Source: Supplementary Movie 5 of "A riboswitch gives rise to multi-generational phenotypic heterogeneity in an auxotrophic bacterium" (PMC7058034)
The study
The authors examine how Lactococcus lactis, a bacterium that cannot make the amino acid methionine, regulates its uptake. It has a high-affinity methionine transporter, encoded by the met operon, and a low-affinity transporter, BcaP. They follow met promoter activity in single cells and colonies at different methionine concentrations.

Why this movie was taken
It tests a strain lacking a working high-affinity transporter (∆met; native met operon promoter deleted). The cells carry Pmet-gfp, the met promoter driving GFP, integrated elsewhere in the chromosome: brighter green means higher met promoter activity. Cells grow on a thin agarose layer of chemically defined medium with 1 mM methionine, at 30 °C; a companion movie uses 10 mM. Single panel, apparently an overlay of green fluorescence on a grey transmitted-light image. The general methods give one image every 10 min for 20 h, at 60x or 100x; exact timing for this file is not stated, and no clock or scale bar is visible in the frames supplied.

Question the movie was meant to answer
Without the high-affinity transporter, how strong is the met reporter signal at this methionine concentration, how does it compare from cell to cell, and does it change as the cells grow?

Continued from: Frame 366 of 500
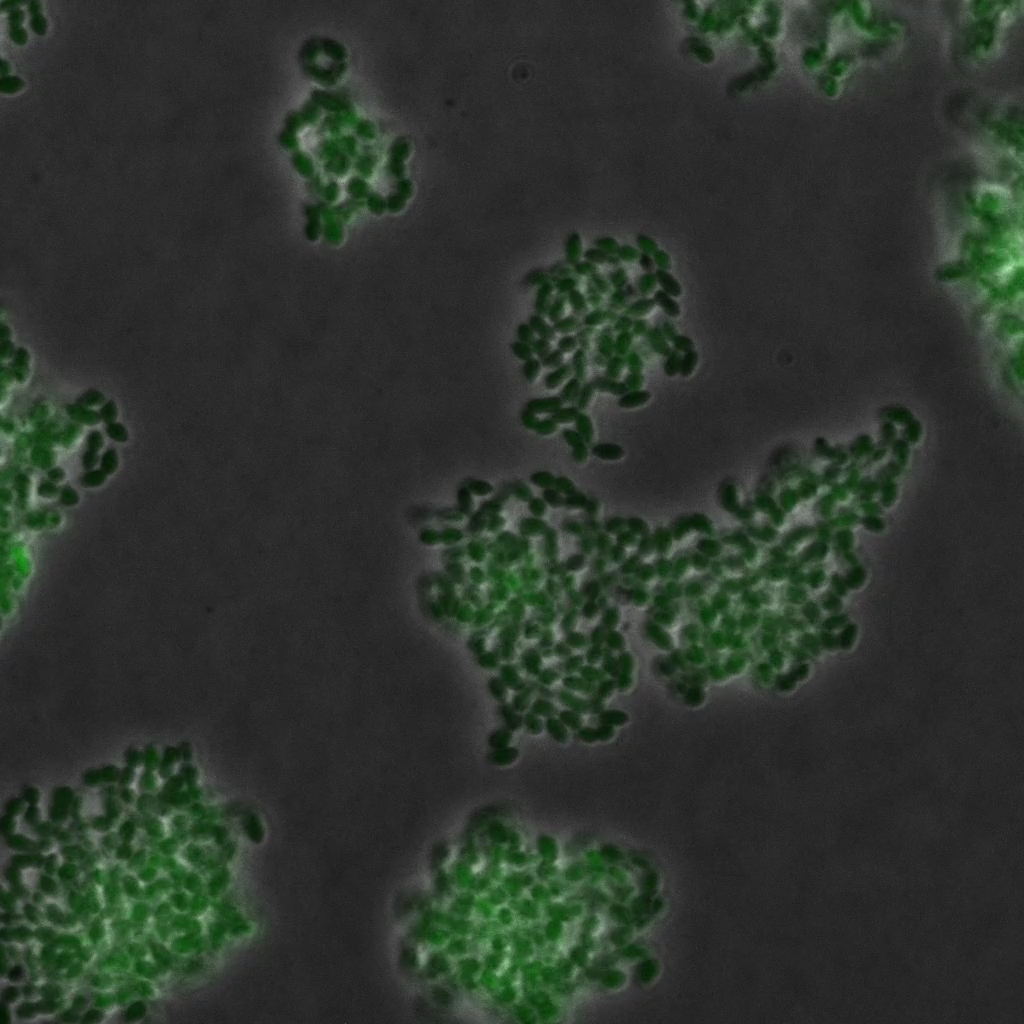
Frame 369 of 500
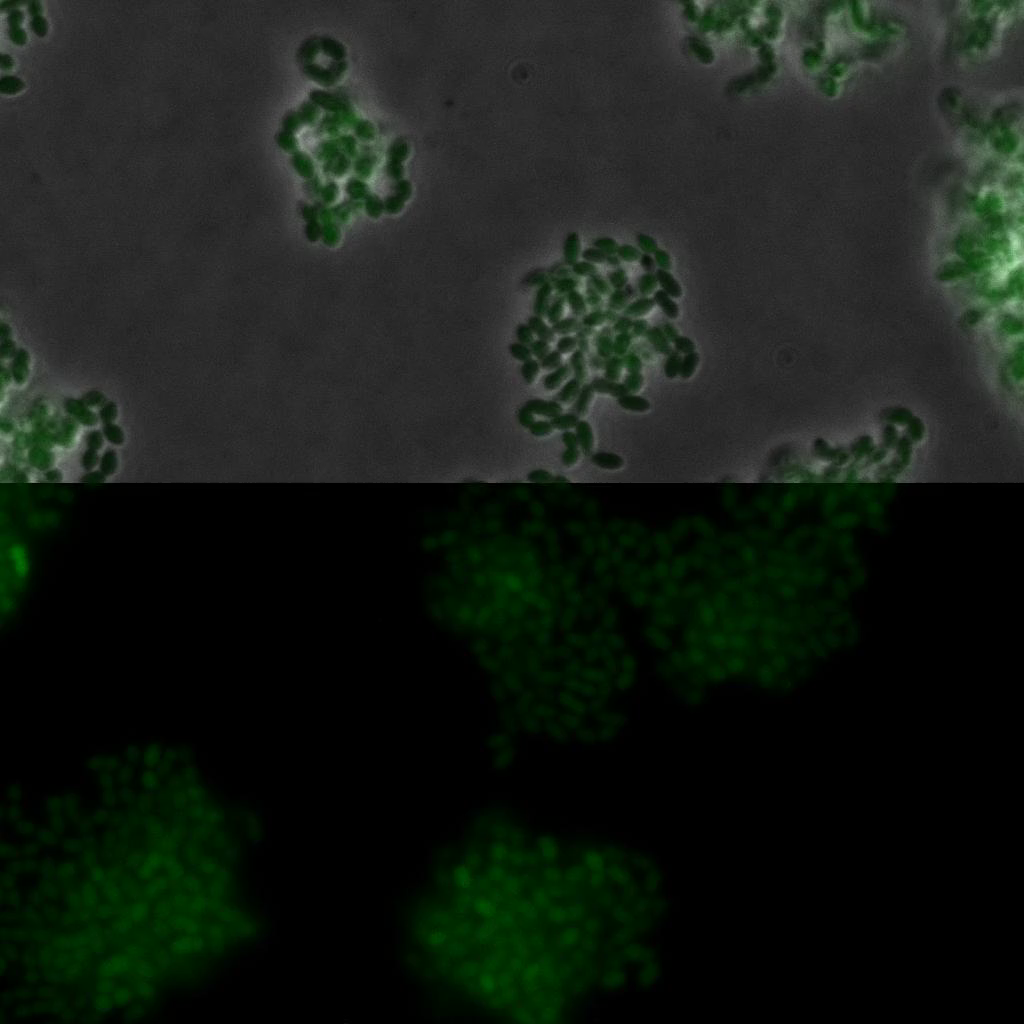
The cells barely advance over these three frames: the weak lineage's tail extends slightly as its linked cells grow, with no sign of promoter induction or shut-off. The transmitted-light layer is missing from the lower half of this frame, so the cells there have not darkened or died; their GFP is simply seen alone.

That view supports continuing low to moderate met reporter levels. Cells along the flat margins and across the bridge between the central microcolony and long-chain group are faint but still labelled, and the bridge again shows no local rise. The two large lower colonies carry more signal, especially inside. Their interior brightness is therefore fluorescence and not just the transmitted-light halo, although overlapping cells probably still inflate it. One patch at the side edge stands out strongly, as it did before; it could be a high-expressing cell or a stack of cells.

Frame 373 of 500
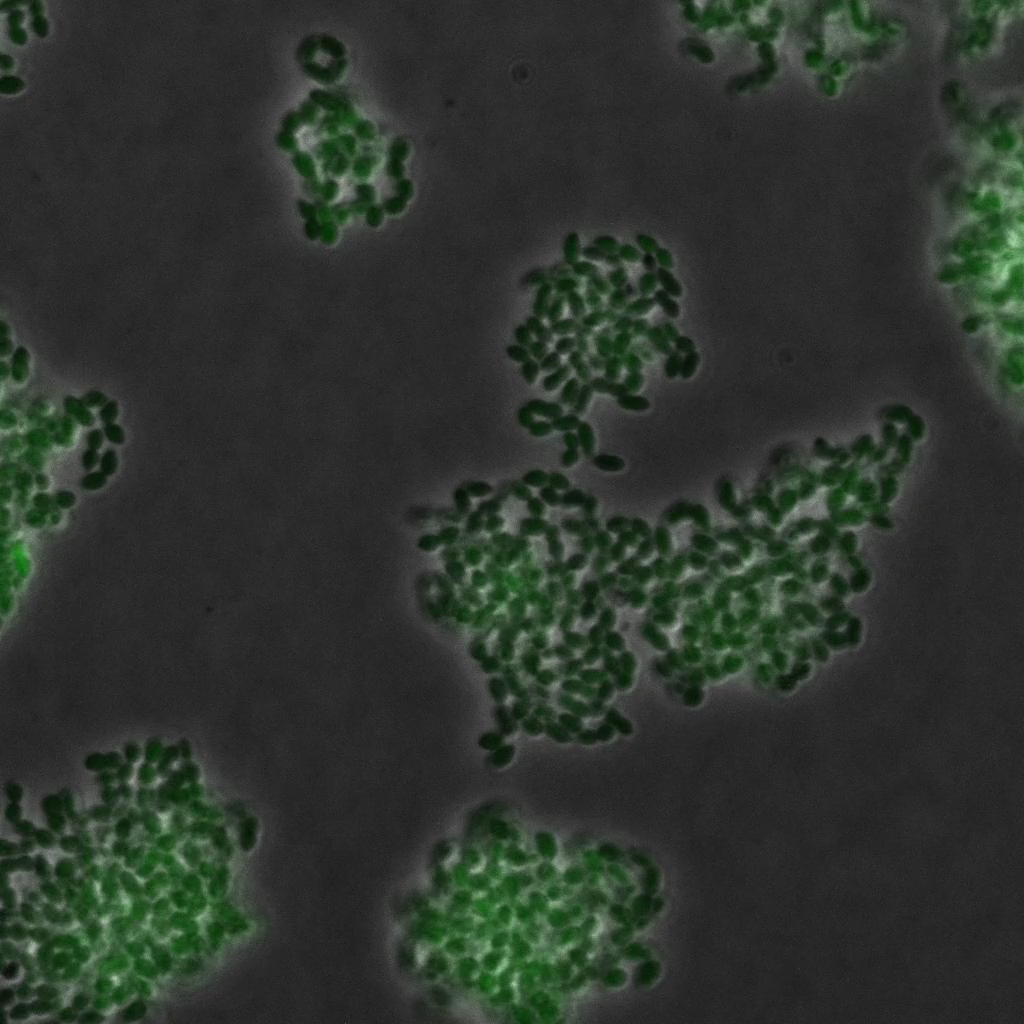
The cells grow too little over these four frames to change the picture: the weak lineage keeps its tail and loop, still just short of the central microcolony, and no group visibly induces or silences the met reporter. With the transmitted-light layer back, the lower colonies show intact, tightly packed cells, confirming that the previous darkness was not a loss of cells.

The margins and the bridge between the central microcolony and long-chain group are made of separately outlined, faintly labelled cells. The stronger signal in the central microcolony lies where cell outlines blur and crowd together, so overlapping cells probably explain much of it, although somewhat higher expression there cannot be excluded. The two dark cells in the weak lineage still lack GFP beside labelled neighbours, as expected if they are dead.

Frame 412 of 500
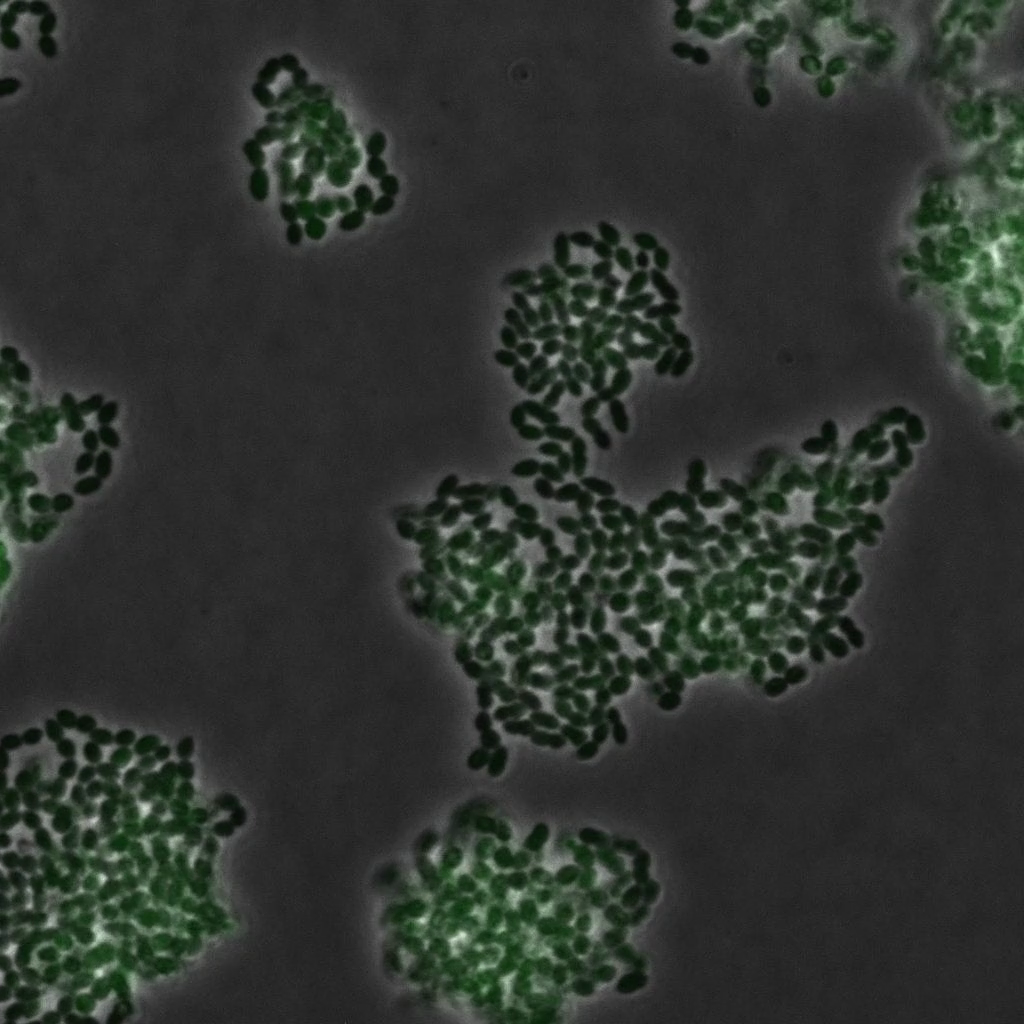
The cells' GFP fluorescence is now disappearing and not merely being diluted. Each colony's total falls steadily, by roughly 30% over this interval, while the joined colonies spread by only about a tenth, and signal per cell drops by some 40%. Net GFP synthesis has probably nearly stopped, so bleaching is no longer made good; lactic acid may also dim GFP by lowering the pH inside the cells. Sharper focus near frame 398 makes cell bodies look abruptly darker, but the decline began earlier and continues afterwards. In the 10 mM companion, total fluorescence likewise falls just as colony growth stops, at a much earlier frame. The loss therefore seems tied to the end of growth and is weak evidence that methionine has become plentiful. The large lower colonies still carry more signal than the thin margins, and no group is induced.

Growth slows to about half its earlier rate, then further after about frame 400, perhaps because nutrients are running low or acid is building up. Before that, the weak lineage's tail reaches the central microcolony by about frame 384, and the cleft beside its bridge to the long-chain group fills in. Cells at these junctions stay faint, so contact still brings no visible starvation response.

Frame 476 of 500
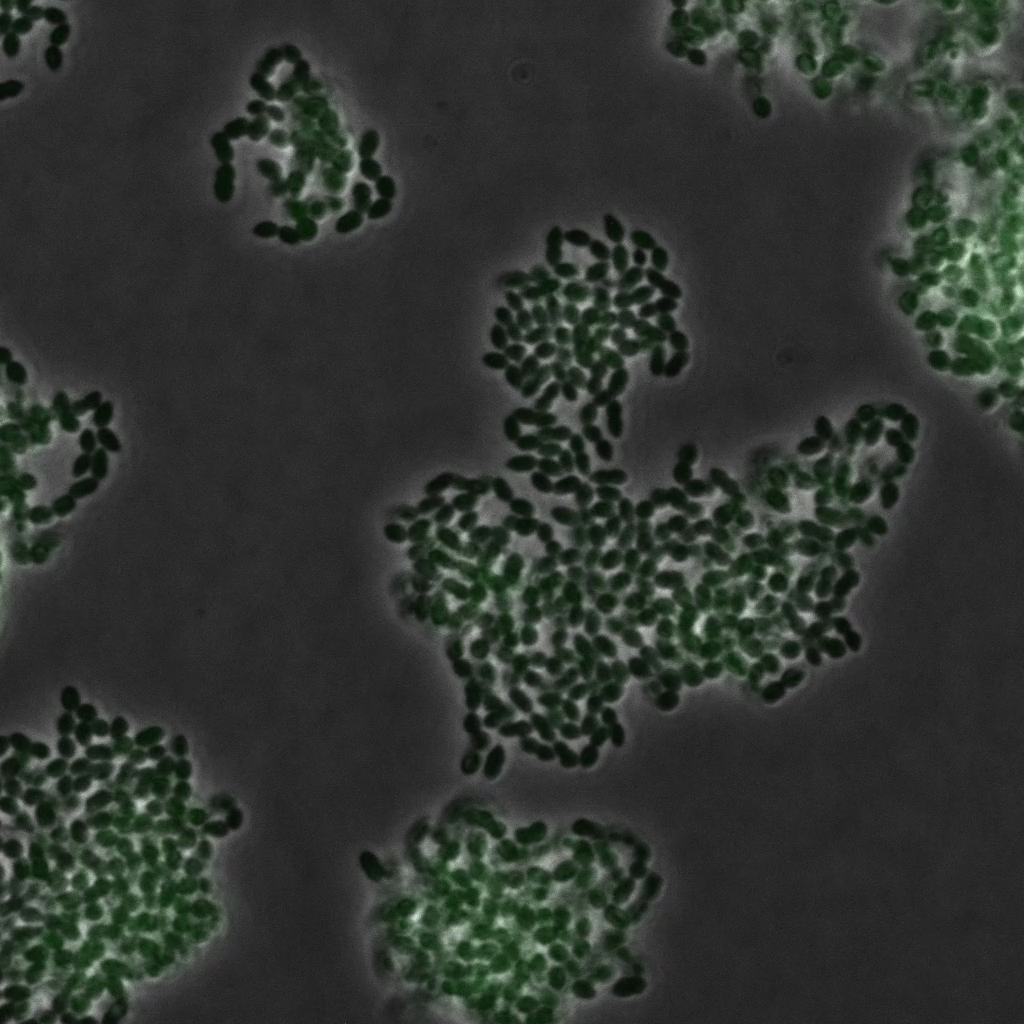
The cells have nearly stopped growing, and their reporter signal passes through its lowest point. Total fluorescence in the joined colonies, the small upper colony and a large lower colony keeps falling to about frames 444–455, then turns upward by roughly 7–15% by frame 476. Over these 64 frames the joined colonies spread by less than a tenth, whereas earlier they grew by a quarter or more in about half that time. With so little dilution, a small amount of new GFP would be enough to reverse the trend. Some cells may again be sensing a methionine shortage, but a partial recovery of internal pH or better GFP maturation could look the same.

The rise is faint and shared, with no single group flaring up. Acid or exhaustion of another nutrient remains a plausible reason for the arrest, and cells too starved to make protein could not report a methionine shortage strongly.

The remaining movement is mostly chain rearrangement. In the small upper colony, edge cells come apart between about frames 419 and 426 and two short chains swing outward, probably because links between daughters separated. The large lower colonies remain brighter than the weak lineage.

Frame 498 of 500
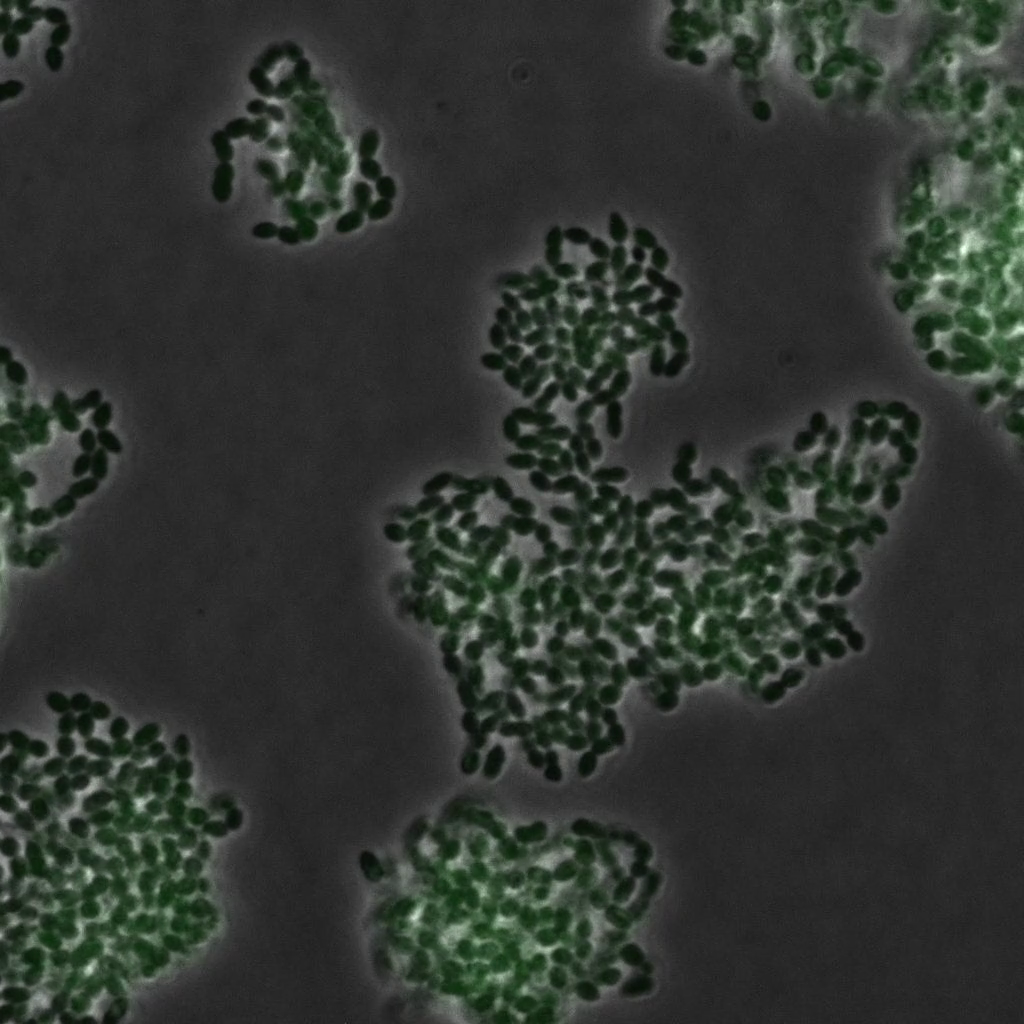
The cells are almost at a standstill, yet their met reporter signal keeps edging up. Total fluorescence rises another 6–12% in the separate colonies while the joined ones spread by only 2–3%, making the recovery since the low point about 15–25%. GFP can build up even from a weak promoter when nothing dilutes it, so these cells are probably still alive and may still be expressing from the met promoter. The companion at 10 mM shows no such late rise, which fits a returning methionine shortage here, but a drift in pH or illumination is not excluded. Chains still shift locally: on the lower edge of the joined colonies, neighbouring cells part and one pushes outward, and on one large lower colony a short chain at the margin swings sideways, perhaps from residual elongation or relaxing links.

Over the whole movie, nearly all intact cells carry reporter signal that rises about 2.5-fold early, roughly halves as they multiply, holds for a while and then fades as growth ends. Lineages differ modestly, without a clear on/off split. This fits a population fed by BcaP that senses a methionine shortage at 1 mM, most strongly at the start. The 10 mM companion supports this: cells there dim from the outset and grow two to three times faster. Stacked cells make colony interiors poor guides to expression.

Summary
*Lactococcus lactis* cannot make methionine. Without the high-affinity transporter, these cells depend on low-affinity BcaP, while Pmet-gfp reports how strongly they still call for the missing system. GFP is long-lived, so brightness reflects promoter output balanced against dilution by growth. Each image is held for three or four frames, about 140 images in all; at one per 10 min that would be roughly 23 h, but the file's timing is not stated, so times are frame numbers.

Founders start as labelled pairs and short chains. By frame 66 signal per cell has risen about 2.5-fold; it peaks near frames 75–90. Net GFP synthesis then drops and growth roughly halves the signal by frame 241. From about frame 260 to 344 synthesis keeps pace with division and signal per cell is steady. Growth slows after about frame 350, and from frame 344 each colony's total fluorescence falls, to little more than half by frames 444–455. A small shared rise of about 15–25% follows by frame 498, with growth nearly stopped. Attached daughters buckle chains into loops and clusters, and neighbouring colonies merge from about frame 298 without visible induction at their contacts. A few cells abruptly lose GFP and probably die.

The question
Largely answered within the movie's limits. At 1 mM methionine, nearly all intact cells carry reporter signal and raise it early, with modest differences between lineages and no clear on/off split (frames 1, 66, 194). Signal changes with growth: early surge, dilution, plateau (to frame 344), then loss as growth ends. The surge fits cells sensing a methionine shortage: in other work ∆met yield tracks methionine between about 0.5 and 5 mM [PMC7375092]. In the 10 mM companion, cells dim from the first frames and grow two to three times faster. In the wild-type movie at 1 mM, most cells show no detectable signal and a minority of lineages are labelled.

The late loss is not good evidence that the shortage eased, because a colony's total cannot fall by dilution and the companion also loses signal when its growth stops. Display scaling may differ between movies, so absolute strength cannot be compared. Stacked cells, focus shifts, bleaching and preculture GFP limit other comparisons.

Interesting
First, a dim lineage outgrows a brighter one. Both start as pairs, but by frame 194 the weak lineage has nearly twice as many cells as the small upper colony. Faster growth may dilute GFP, or better methionine uptake may do both. Confidence is low, from two lineages; lineage tracking with a constitutive second reporter and variable BcaP levels would test it.

Second, growth slows and fluorescence falls together in all colonies, despite free space, and the same pairing occurs much earlier at 10 mM, when colonies cover a similar area. A shared limit such as lactic acid or another nutrient is therefore more likely than crowding or methionine exhaustion alone. Fading GFP could reflect bleaching without replacement or acid quenching. Confidence is moderate; buffering, a pH sensor or fresh-medium perfusion would separate these.

Third, the faint rise after frame 455 has no counterpart at 10 mM, so it might be renewed met expression in arrested cells. Confidence is low; adding methionine late should abolish it.

Fourth, single cells abruptly go dark (by frames 94, 334 and 351) beside labelled sisters. Envelope failure, perhaps from autolysin or prophage activity, could cause this. Loss of GFP is fairly clear but its cause is unknown; propidium iodide and autolysin or prophage deletions would test it.

